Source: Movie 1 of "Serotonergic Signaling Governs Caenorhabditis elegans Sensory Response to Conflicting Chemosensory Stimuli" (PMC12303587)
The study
The authors give food-deprived C. elegans an aversive pheromone (osas#9), an attractive extract of E. coli bacteria, or both, and test which signals and neurons shape the behaviour, using mutants, neuron ablation and calcium imaging.

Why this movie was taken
It is one of two example movies of the drop assay. One worm is filmed on an unseeded agar plate (NGM); in the assay, worms are starved for 1 h first. A drop of about 5 nl, made with capillary tubing, is put on the tail of a forward-moving worm, and liquid reaches the head by capillary action. Avoidance is scored if, within 5 s, the worm reverses by at least two body bends or makes a 180° omega turn; continued forward movement, a stop without reversal or one backward bend is non-avoidance. Single view, no fluorescent marker, no printed clock or scale bar. Genotype and drop contents (stimulus or solvent control) are not stated.

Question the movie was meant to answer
How does the worm move before and after meeting the drop, and would it be scored as avoidance or non-avoidance?

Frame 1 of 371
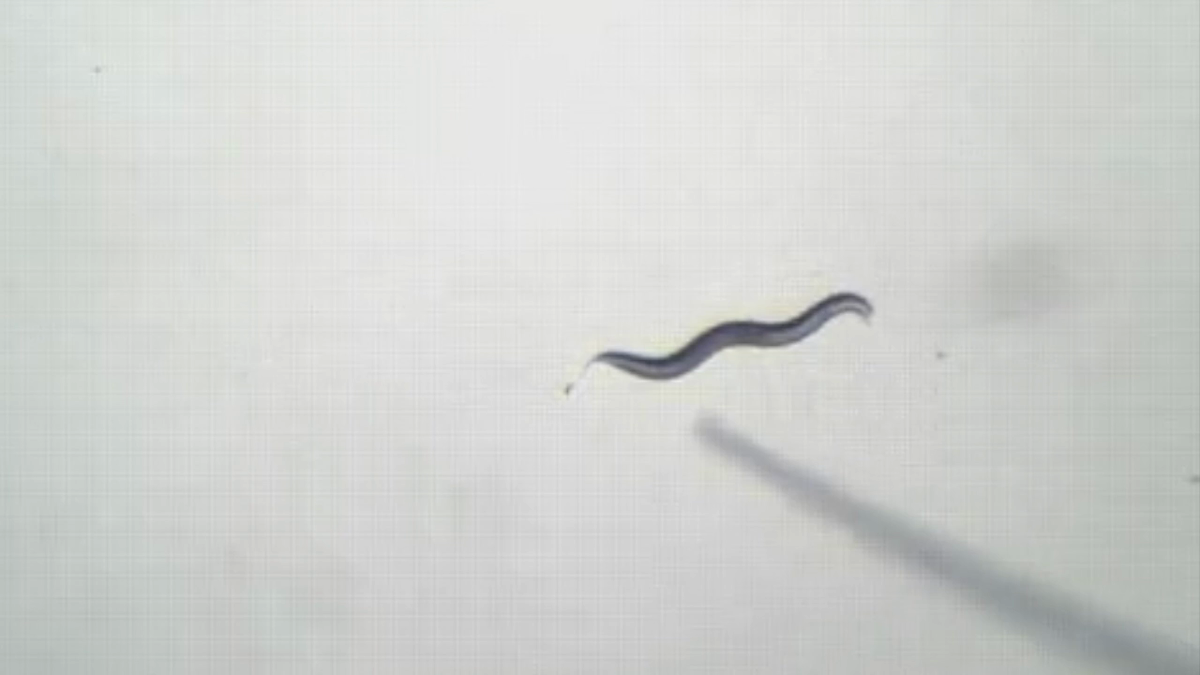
The animal is a single C. elegans, probably an adult, crawling on its side on bare agar. Body-wall muscles on its dorsal and ventral sides contract in alternation, driven by cholinergic motor neurons while GABAergic neurons relax the opposite side. The resulting bends travel from head to tail for forward crawling; command interneurons such as AVB favour this state, while AVA and its partners favour reversal. The assay probes how chemosensory input tips that balance. Liquid placed at the tail wicks along the body to the head, where the amphid neurons open to the outside; phasmid neurons in the tail can also sample it. In other work, ASH is a major trigger of reversal to repellents, and osas#9 avoidance depends mainly on ASH (PMC6639374).

Here the worm holds a shallow sinusoid of about two waves, with no deep omega bend, in keeping with ordinary crawling. One end narrows to a fine, whip-like tail, so the blunter, paler, curved end is probably the head; the dark trunk between is mostly intestine and gonad. The capillary hangs out of focus, so above the agar, and no liquid visibly surrounds the body: this looks like the pre-stimulus state. One frame cannot show direction of travel.

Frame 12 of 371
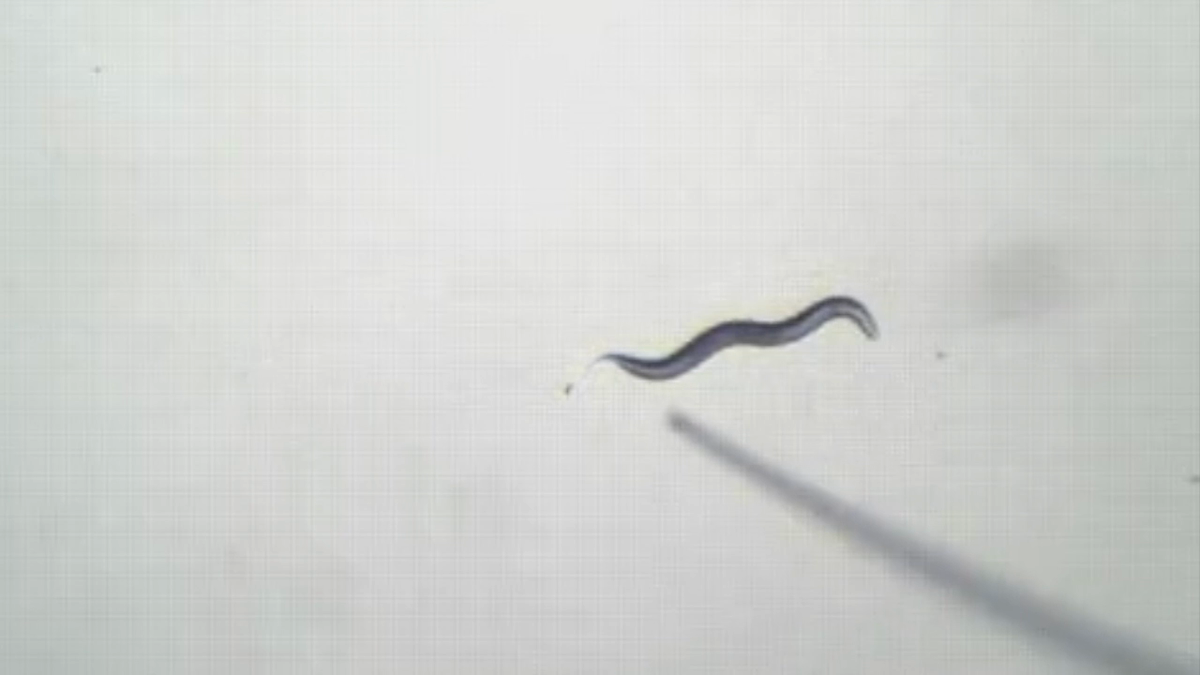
The worm is crawling forward, slowly and without interruption. The blunt end pushes ahead along its curve while the dark trunk draws away from the fixed speck near the tail tip. This supports the earlier guess that the blunt end is the head.

The head's curve deepens as it advances, so head and neck muscles on the inner side are probably contracting, driven by head motor neurons, to set the next bend. Behind it, the bends stay almost in place on the agar while the body slides through them. They therefore travel tailward relative to the body, as expected when each segment's motor neurons sense the bend in front and repeat it, a proprioceptive coupling known from other work. Grip from the thin water film keeps sideways slip small.

The capillary comes into sharper focus beside the rear half, so it is being lowered, but no liquid has visibly reached the worm. This is baseline forward movement, as the assay requires, and cannot yet be scored.

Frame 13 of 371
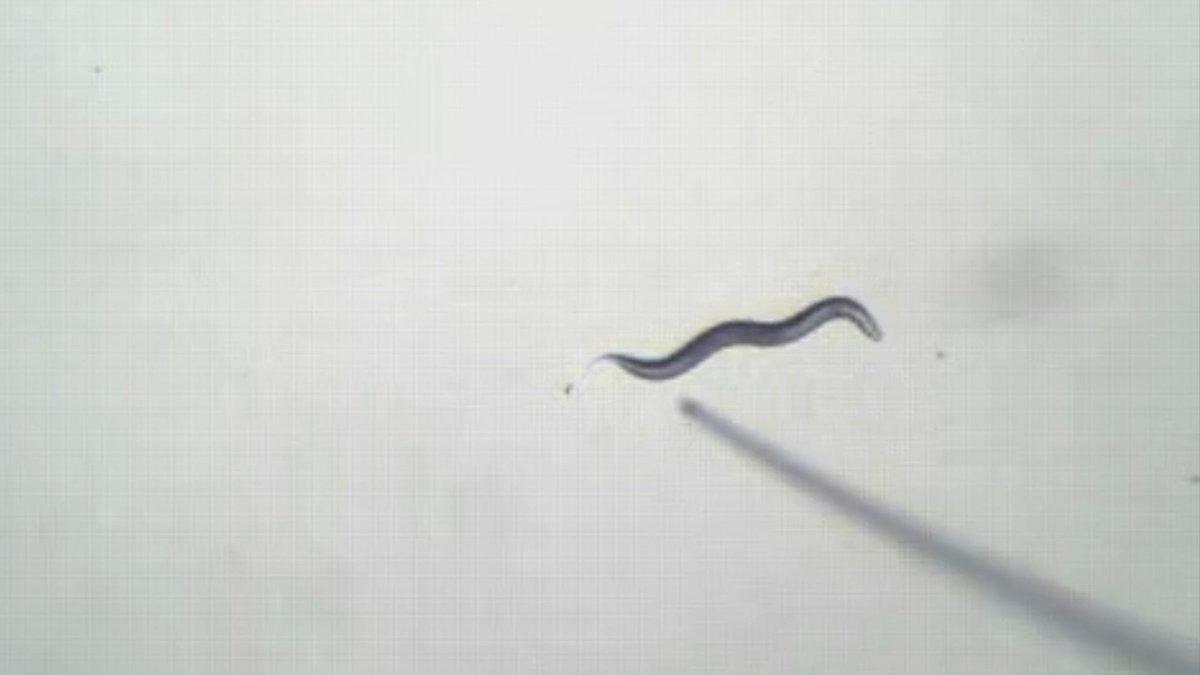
The worm stays in its forward-crawling state and shows no response yet. Over this single frame the head edges forward by a small fraction of a body width at most, while the bends behind it hold their shape and place. One frame is short compared with a body-bend cycle, so the motor circuit has had little time to change posture, and this near-stillness should not be read as a pause.

The capillary tip moves closer to the rear half of the body, but no liquid has visibly touched the cuticle. The amphid and phasmid endings have therefore probably not met the dissolved stimulus, and the balance between forward and reversal command neurons should still reflect baseline. The head does not pull back, so the approaching capillary has not itself triggered a visible withdrawal. The 5 s scoring period has not visibly begun.

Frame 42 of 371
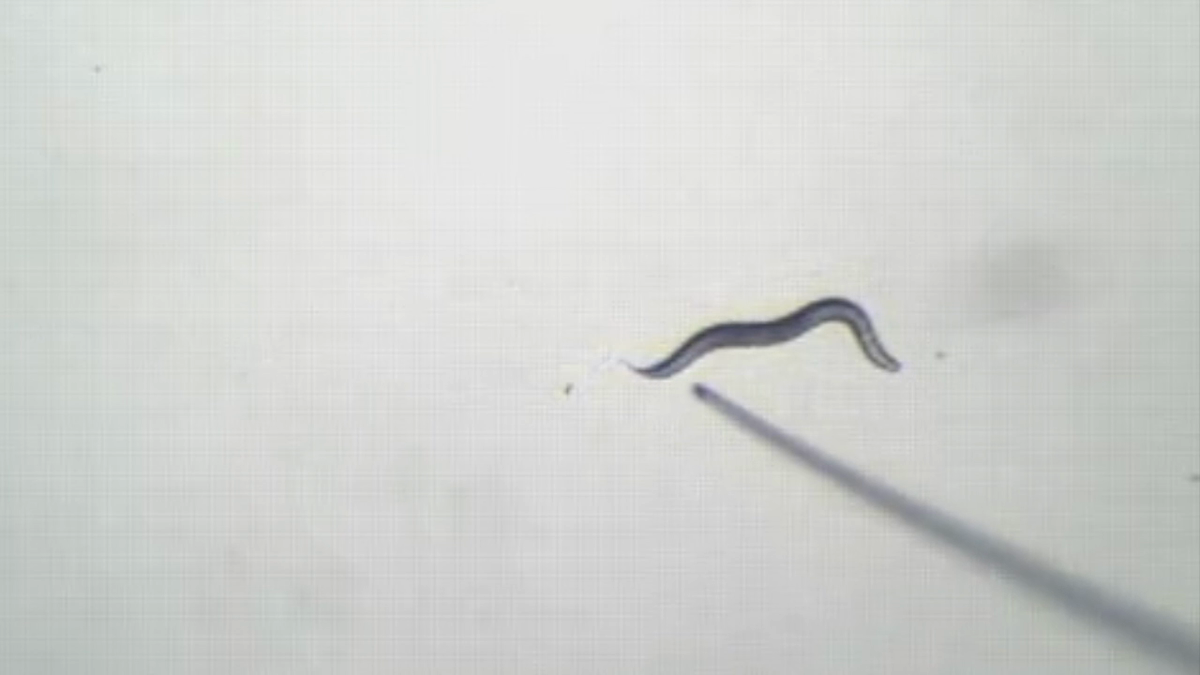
The worm is still crawling forward and has completed one head swing to begin the next bend. The head first curls tightly toward the side it was already bent to, then unbends, and its tip turns outward the opposite way as the neck extends. Head and neck muscles on the inner side probably relax while those opposite contract. In other work, motor neurons such as SMD and RMD take part in this alternation. The momentary hook is not an omega turn: the trunk never folds, and the head reopens.

Behind the neck, the main bends stay almost fixed on the agar while the tail slides forward by roughly a tenth of a body length, away from the speck. This again shows the wave passing tailward along the body, with no backward slide that would suggest AVA-driven reversal.

The capillary tip nears the rear body, but no drop is visible on the cuticle, so this head bend is best read as baseline steering, and scoring cannot yet begin.

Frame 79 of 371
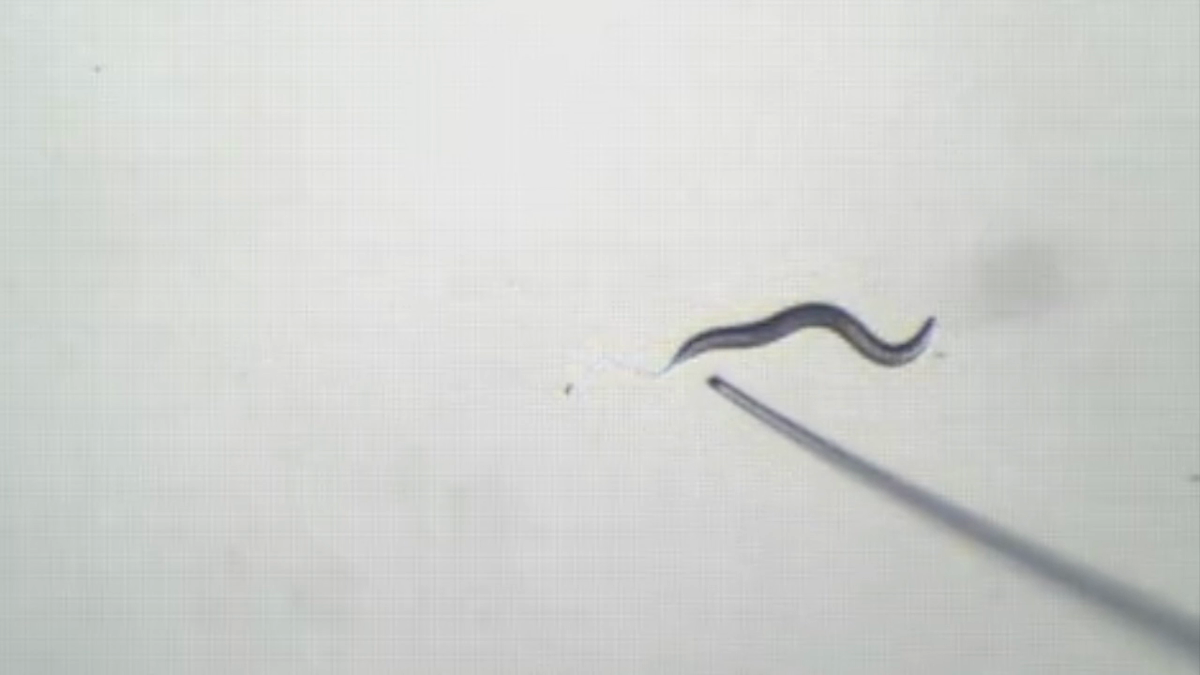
The worm remains in forward crawling and adds the next half-wave at the front. The outward turn of the head seen last time grows into a full bend: the head tip swings across and ends pointing away from the capillary, while the neck settles into the place the head occupied before. The muscles that began this swing therefore probably stay contracted as their bend is handed to neck and anterior trunk segments, in keeping with the proprioceptive coupling described earlier.

The tail slides forward by just over a tenth of a body length while the older bends pass steadily tailward along the body and stay close to their places on the agar, so the rear follows nearly the same path as the front. The faint wavy line behind the tail is probably in part a video afterimage of its earlier positions, so it is not good evidence of a groove. The crest behind the neck drifts only slightly tailward, so slip is small.

The capillary tip is now sharply focused beside the rear body, but no liquid is visible on the worm. The head's turn is a normal half-cycle without backward movement, so it is not an avoidance response, and scoring cannot start.

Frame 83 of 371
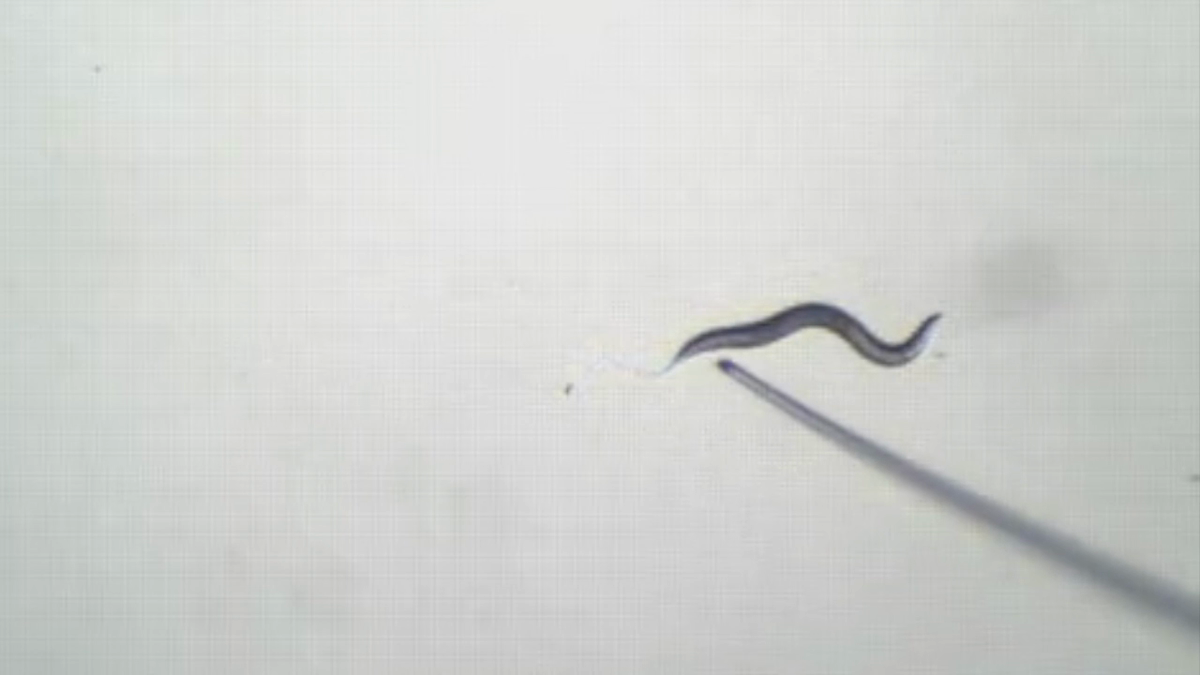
The worm remains in forward crawling, and its head is just starting to relax out of the bend it completed last time. The head tip advances slightly and steadily, swinging outward so that the head lies a little less curled and points more nearly along the direction of travel. Muscles on the inner side at the very front are probably beginning to relax as the opposite side takes over. The neck and trunk bends barely move, which fits a bend that starts at the head and has had no time to spread tailward.

The capillary tip comes within about a body width of the rear trunk, just ahead of the tail, yet no liquid is visible on the cuticle. The worm neither speeds up nor pulls back, so the nearby capillary has not visibly evoked an escape response. Chemosensory endings have probably not yet met the drop, and this still counts as pre-stimulus baseline.

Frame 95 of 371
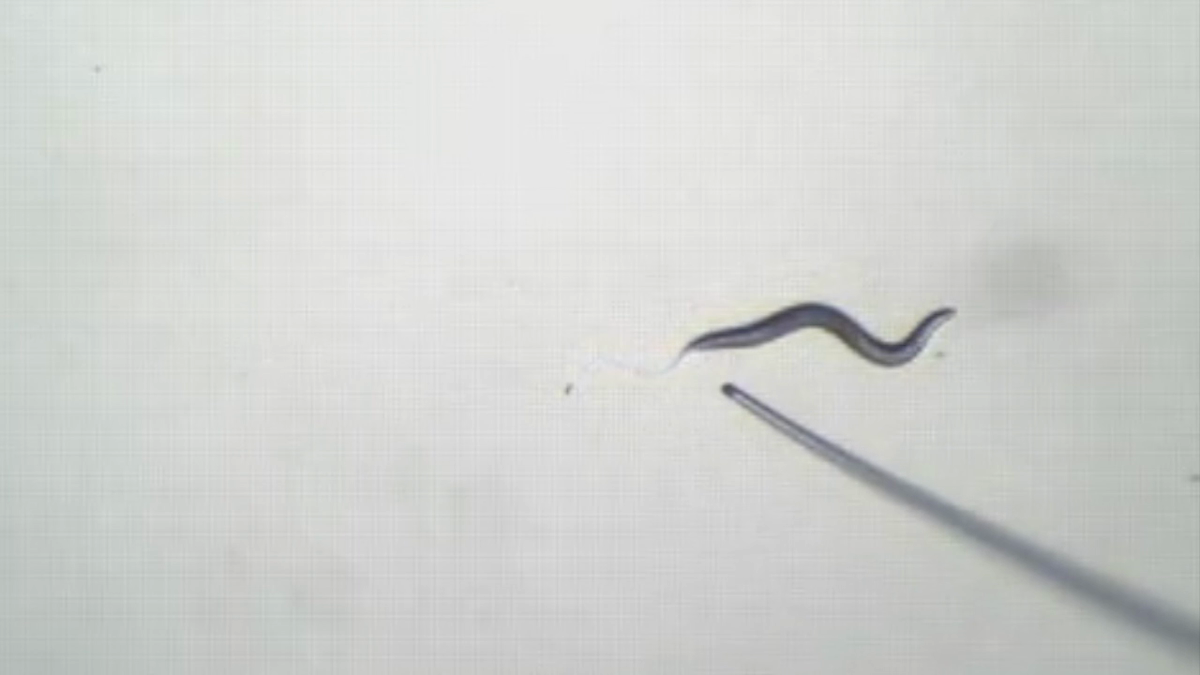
The worm keeps crawling forward, and its head has begun the opposite half-cycle. The relaxation just starting in the last note becomes a true reversal of curvature: as the head extends forward, its tip arcs over toward the direction of travel, while the neck behind still holds the older bend. Muscles on the formerly stretched side of the head are probably now contracting, while the neck muscles have not yet switched, so two opposite bends sit next to each other, as expected when each new wave starts at the front.

The trunk crests stay nearly fixed on the agar while the tail slides forward by about one-twentieth of a body length along the path of the body ahead of it, so propulsion continues with little slip and no reversal.

The capillary tip moves away from the rear body, and no liquid is visible on the cuticle. A very thin film cannot be excluded, but the unbroken rhythm gives no sign of a sensory response, so this probably remains baseline and scoring has not visibly begun.

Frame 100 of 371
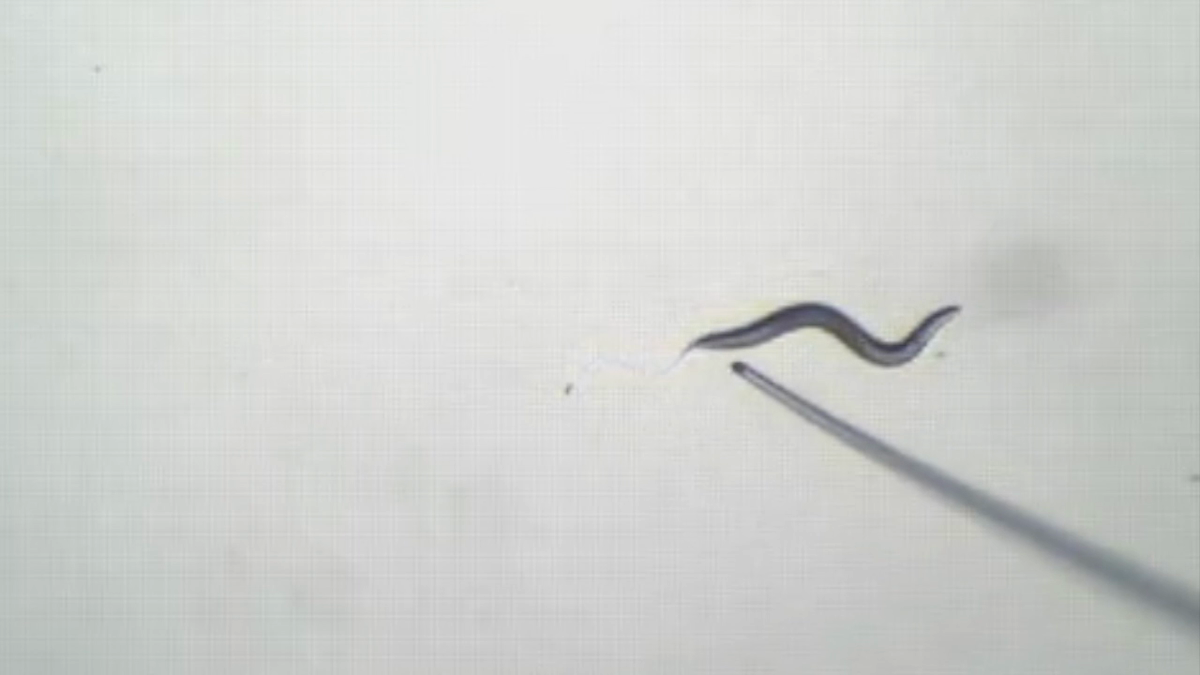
The worm is still in its forward-crawling state, and the head half-cycle described last time carries on without interruption. The head tip and the tail both advance by roughly the same small amount, about a quarter of a body width, while the trunk crests stay almost where they were on the agar. Front and rear moving together show that the whole body is still sliding along its own track, so the motor neurons are probably still passing the same wave tailward. The head's curve changes very little, as expected over a small part of a bend cycle.

The capillary tip swings back to less than a body width from the rear trunk, just ahead of the tail, where a drop could soon be delivered. No liquid is visible on the cuticle and the worm neither stops nor backs up, so its amphid and phasmid neurons have probably not yet met the stimulus. This remains baseline, with nothing to score.

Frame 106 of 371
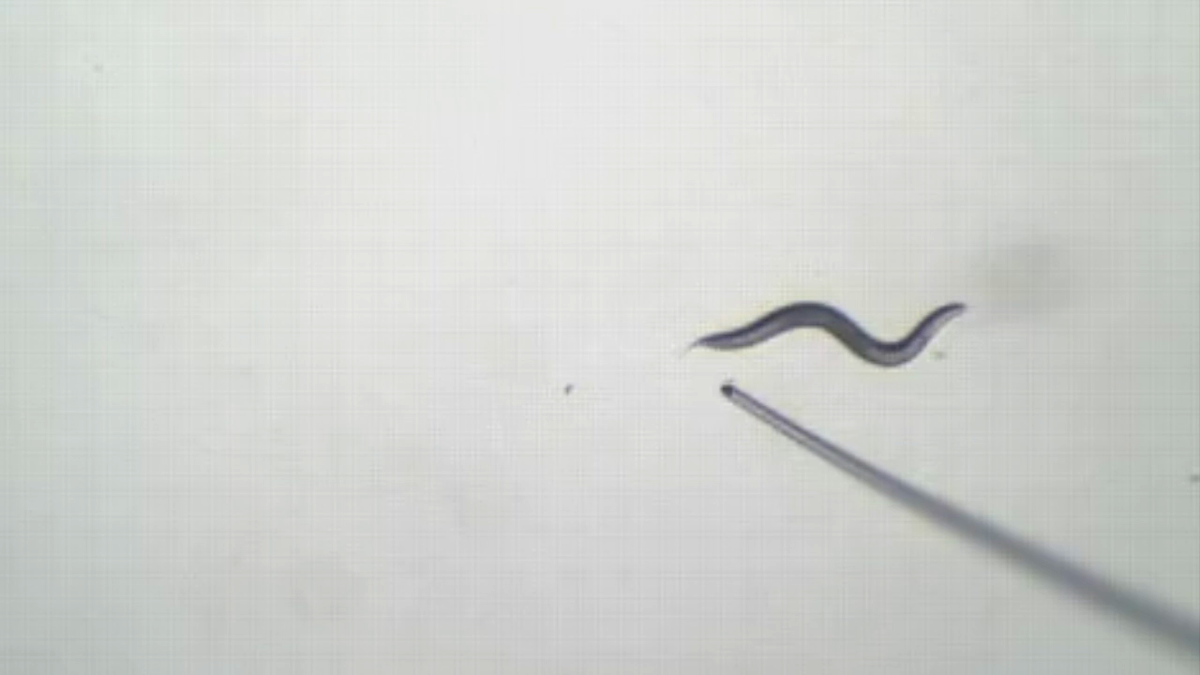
The worm is still crawling forward, with no sign that its motor circuit has switched toward reversal. The head tip advances by only a small fraction of a body width while the tail slides forward by somewhat less than half a body width, and the trunk bends keep their shape and place. Forward drive therefore probably continues through a small part of one bend cycle. The head holds its gentle outward curve, with no pull-back or deepening toward an omega turn.

The capillary tip backs off to more than a body width from the rear trunk and shifts level with the tail. No drop or wet rim appears on the cuticle, so the amphid and phasmid endings have probably not met the stimulus, and scoring cannot start.

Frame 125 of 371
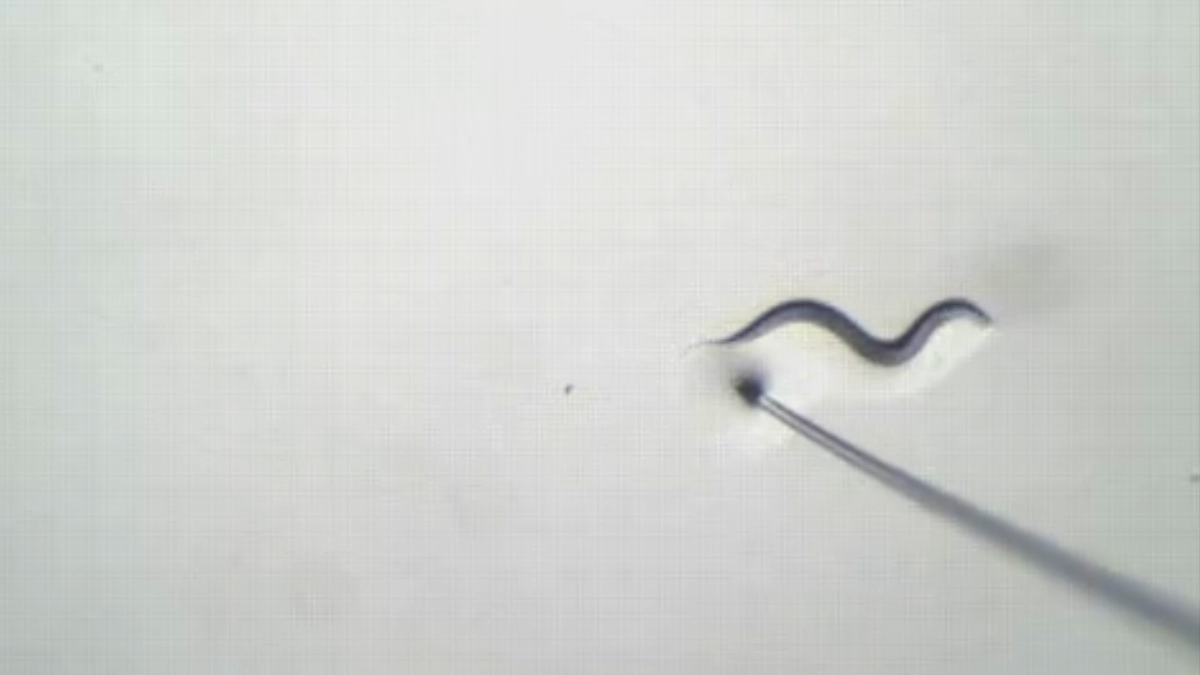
The worm is still crawling forward as the liquid reaches it, so stimulus exposure begins here. A drop appears at the capillary tip beside the tail, then a bright wet margin spreads along the body's near side, first by the rear and mid trunk and then up to the head tip. This is the expected capillary flow, guided by the cuticle and the agar's water film. Amphid endings such as ASH's can probably now sample the dissolved contents; phasmids may have met them slightly earlier, although wetting at the tail tip is unclear.

The head advances by nearly a tenth of a body length and curls toward the wet side while the trunk crests hold their places. The curl starts before liquid visibly reaches the head, so it is probably the next ordinary head bend rather than a chemosensory response. No backward slide or omega fold has appeared, so there is no sign yet of a switch to AVA-driven reversal. The 5 s scoring window has probably just opened, and the outcome is undecided.

